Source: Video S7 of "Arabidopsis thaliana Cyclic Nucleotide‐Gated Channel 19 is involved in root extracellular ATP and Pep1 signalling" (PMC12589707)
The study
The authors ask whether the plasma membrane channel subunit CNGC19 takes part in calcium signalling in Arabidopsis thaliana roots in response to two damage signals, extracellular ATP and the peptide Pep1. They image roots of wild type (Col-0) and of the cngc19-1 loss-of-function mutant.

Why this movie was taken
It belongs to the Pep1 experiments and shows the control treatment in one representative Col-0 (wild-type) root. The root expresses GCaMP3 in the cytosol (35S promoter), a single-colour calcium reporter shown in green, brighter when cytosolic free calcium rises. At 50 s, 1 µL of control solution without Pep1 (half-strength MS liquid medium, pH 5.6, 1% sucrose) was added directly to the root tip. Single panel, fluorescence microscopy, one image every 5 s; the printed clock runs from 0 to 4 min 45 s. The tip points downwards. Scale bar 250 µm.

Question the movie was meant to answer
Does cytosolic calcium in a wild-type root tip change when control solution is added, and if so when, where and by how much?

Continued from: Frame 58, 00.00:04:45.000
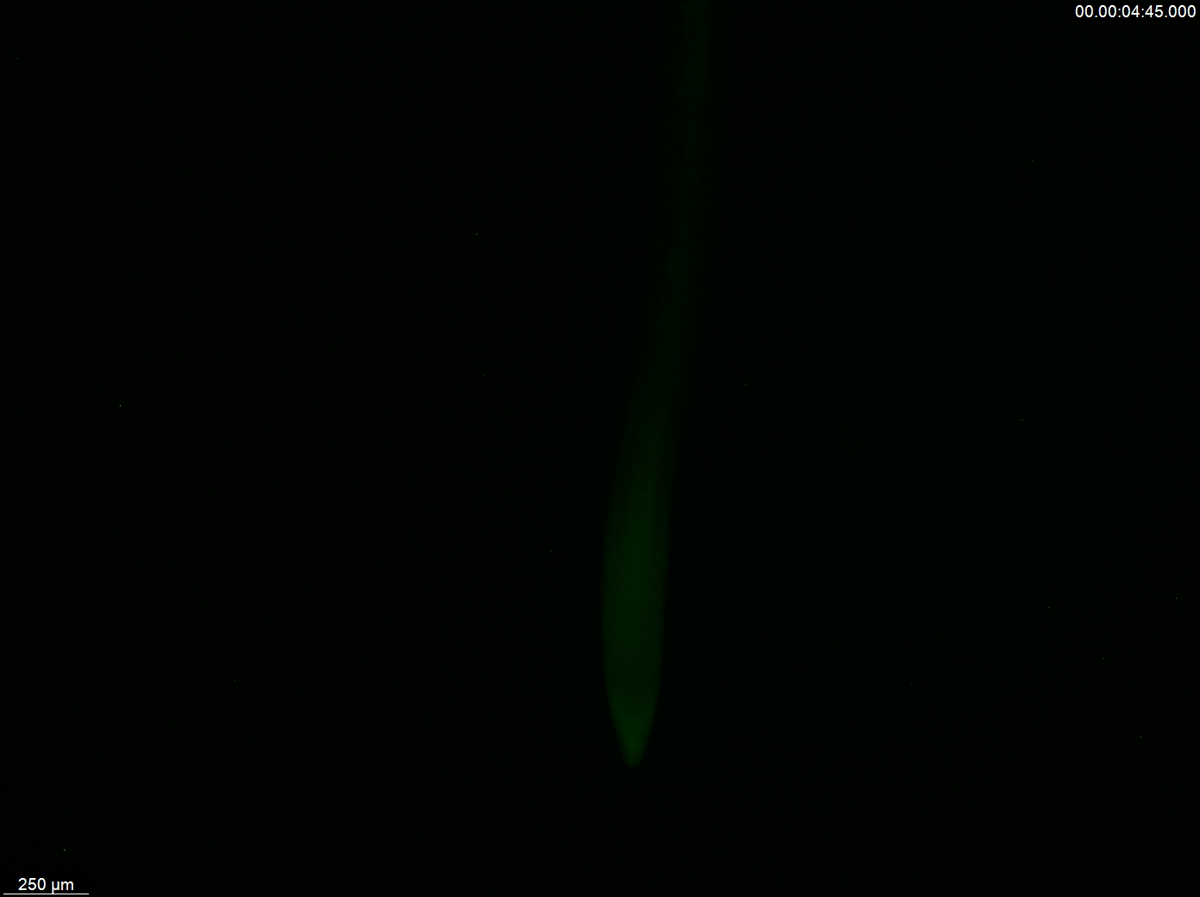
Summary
Root cells keep cytosolic Ca²⁺ low by pumping it out against steep gradients, so opening plasma membrane channels would brighten GCaMP3 within seconds. Before addition, the wild-type cells hold a steady, faint glow, strongest in the cap. At 50 s everything, including bare medium, brightens for one image, probably from stray light. By 55 s the control solution has arrived: the meristem brightens by about a third, elongating cells by a few per cent and the very faint older root by half or more, while the root looks wider and displaced and the cap, crossed by the droplet's edge, loses over half its signal. No flash or wave follows.

The meristem gain then sinks steadily, to about a quarter at 2:00, 7% at 3:25 and 2% at the end, as width, position and cap return towards their starting state. That shared time course favours settling liquid bending the light, although a weak, slowly decaying Ca²⁺ rise could overlap it. At the end, cap, meristem and elongating cells are within about 5% of their initial brightness, so the carrier evoked no clear tissue-wide Ca²⁺ signal. By contrast, in the study's Pep1-treated wild-type root the elongating cells brighten several-fold within 10 s and the meristem more than doubles by about 2:00.

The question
Partly answered. In this root, control solution evokes no clear Ca²⁺ rise in cap, meristem or elongating cells, and no travelling wave. The steady baseline (0–45 s) and the return near it at 4:45 show this best. The candidate response is the gain first clear at 55 s, about a third in the meristem and proportionally larger but very faint in the older root. Its decline in step with the apparent widening and offset makes an optical cause more likely, but does not prove it. I cannot give a Ca²⁺ amount from a dim, non-ratiometric reporter. A small rise, a brief cap response or single-cell signals could be missed. One root shows no variation: in the companion control on a cngc19-1 root, the meristem signal climbs by about 60% and then falls below its start.

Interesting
1. The root kept elongating. Between baseline and end the older root stays in place along its axis, displacement grows through the elongation zone, and the meristem and cap advance about 22 µm, some 5 µm per minute, with a similar creep already before addition. That graded pattern fits growth and not sliding of the whole root. Confidence is moderate to high for net growth, but low for any change of rate, because the liquid distorts positions in between. Longer bright-field tracking, with and without droplets, would test that.

2. The meristem's gain fades alongside the distortion. It is probably optical (moderate confidence), but touch or osmotic Ca²⁺ entry could hide beneath it; other GCaMP3 roots do answer a drop of half-strength medium (PMC7503278). A ratiometric reporter, a Ca²⁺-insensitive fluorescent protein or channel blockade with La³⁺ would separate these. The liquid edge at the cap also suggests uneven exposure; a tracer dye would show whether Pep1 delivered this way reaches all zones equally.

3. The cap is brightest at the start and again at the end. This could reflect higher resting Ca²⁺, but more reporter or dense cytoplasm is at least as likely. Confidence in the pattern is high, in its cause low. Ratiometric imaging with calibration at minimum and maximum Ca²⁺ would decide.

